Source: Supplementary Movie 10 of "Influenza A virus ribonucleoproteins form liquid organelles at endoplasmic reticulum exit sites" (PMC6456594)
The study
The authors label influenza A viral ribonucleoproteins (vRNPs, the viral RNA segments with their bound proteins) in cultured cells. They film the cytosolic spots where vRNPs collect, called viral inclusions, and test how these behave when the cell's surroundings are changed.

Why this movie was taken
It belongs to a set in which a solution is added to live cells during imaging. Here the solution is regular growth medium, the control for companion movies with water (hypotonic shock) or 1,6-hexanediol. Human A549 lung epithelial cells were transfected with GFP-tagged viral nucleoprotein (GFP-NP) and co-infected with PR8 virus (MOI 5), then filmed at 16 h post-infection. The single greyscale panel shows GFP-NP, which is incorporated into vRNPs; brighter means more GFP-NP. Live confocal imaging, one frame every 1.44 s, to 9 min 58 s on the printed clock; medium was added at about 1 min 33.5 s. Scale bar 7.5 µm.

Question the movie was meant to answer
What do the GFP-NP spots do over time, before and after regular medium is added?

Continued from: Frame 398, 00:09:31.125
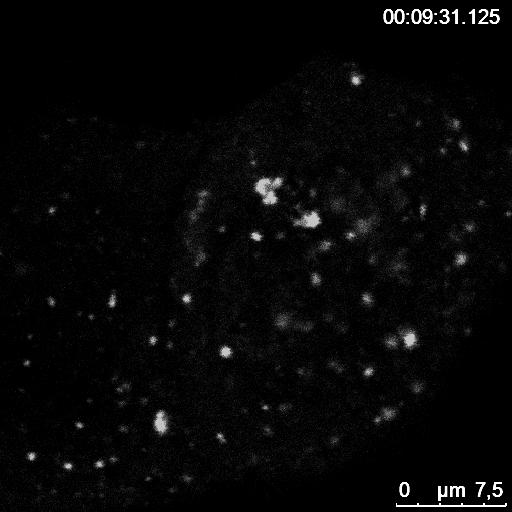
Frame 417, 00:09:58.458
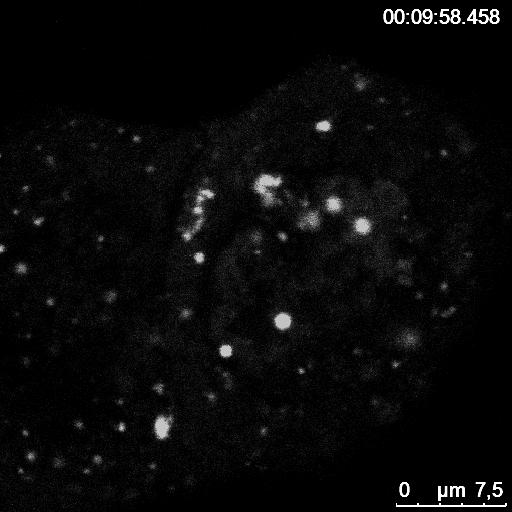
The vRNP inclusions end the recording intact, more than eight minutes after regular medium was added. By 9:35 the depth step has reversed: the three large spheres are sharp again in their old places, and most small inclusions seen over their territory are gone. The spheres are round but measure about 0.9-1.1 µm, against about 1.4 µm before the addition. The slice differs, and the dilute signal has fallen to about half since the start, probably largely by bleaching, which also trims the apparent edge, so real shrinkage cannot be claimed. The pair, about 2.5 µm apart, never merged.

The chain beside the dark seam returns beaded, confirming it had only blurred. Its beads shift slightly but stay strung over about 3 µm. The C-shaped inclusion's lower lobe is hazy again, so its apparent form depends on depth.

Near the upper edge, an inclusion travels about 1.7 µm toward the edge, mostly between 9:44 and 9:54, elongating obliquely and then compacting as it sharpens. Neighbours stay put, so motor- or membrane-driven transport is likely.

Regular medium thus caused no general dissolution or coarsening, although repeated focus shifts preclude reliable inclusion counts.

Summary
Influenza RNA segments, packaged with nucleoprotein as vRNPs, leave the nucleus and gather in cytosolic inclusions. In other work, these accumulate Rab11 membranes near the ER and are thought to help segments meet before budding (PMC10695400). Two adjoining cells are in view, each with a mottled, nucleus-like territory, and GFP-NP is concentrated in many bodies over a dim pool. From 0:00 to 1:22, small inclusions move up to about 2 µm, stretch, touch and part, while three large spheres within one nucleus-like territory stay round and nearly still. From about 1:25 to 1:45, handling and fluid delivery shift the cells sideways and in depth. Most signal leaves focus, then returns with the layout of both spheres and small inclusions preserved. From then to 9:58, small inclusions keep remodelling. One cluster repeatedly opens and regathers, shifts about 3 µm (7:10 to 8:25) and ends as a beaded chain. A C-shaped body never rounds up. The spheres drop out within about 3 s near 5:53 and within one frame at 9:31 but return in place, which fits depth changes, not dissolution and re-formation.

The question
The GFP-NP inclusions persist as discrete bodies and keep moving, touching and separating in the same style before and after regular medium. I saw no general dissolution, coarsening or conversion to spheres. About three quarters of the bodies seen at 1:22 have a counterpart within about 0.5 µm at 1:48, no fewer than over undisturbed intervals of that length, and the share of signal in bright bodies stays near a quarter, higher only while the focus lies elsewhere. The companion water movie shows the same brief blackout at addition, but there the small cytoplasmic inclusions largely vanish over the next few minutes, so such a loss would have been visible here. The losses at 1:30 to 1:42, 5:55 and 9:31 are best explained by defocus. The movie answers only partly for finer effects. Depth changes, fading of the dilute signal to about half (probably largely bleaching) and capped display brightness prevent reliable inclusion counts, size comparisons or proof of individual fusion and fission, and the first 10 s after addition are largely unreadable.

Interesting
First, the three large spheres form a distinct, almost immobile class. The pair stayed between about 2.1 and 2.7 µm apart for ten minutes and never merged, and the third kept its distance from both within about 0.4 µm. They lie within a mottled territory with dark, nucleolus-like holes, and small inclusions appear over them when the focus shifts. In the water movie, similar large bodies around nucleoli outlast the cytoplasmic inclusions. They are therefore probably nuclear GFP-NP bodies, perhaps promoted by overexpression, and should not be counted as cytosolic vRNP inclusions. I am confident of the low mobility and fairly confident of the compartment. DNA and lamina labels in z-stacks, with viral RNA FISH, would test this.

Second, the C-shaped body and beaded chain resist rounding for minutes, suggesting tethered or membrane-bound domains. I am moderately confident, although defocus alters their outlines. A haze in the C's position relative to the spheres at 0:00 suggests it predates medium, and the chain probably descends from a unit that joined before the addition. Rab11 and ER imaging, with correlative electron microscopy, could reveal a scaffold.

Third, inclusions make directed runs, one of about 2 µm in 3 s before medium, and the cluster travelled while rearranging, suggesting intermittent pulling on linked inclusions. Motor transport is plausible but unproven in this movie. Fast volumetric imaging with a microtubule label and nocodazole or dynein inhibition would test it.

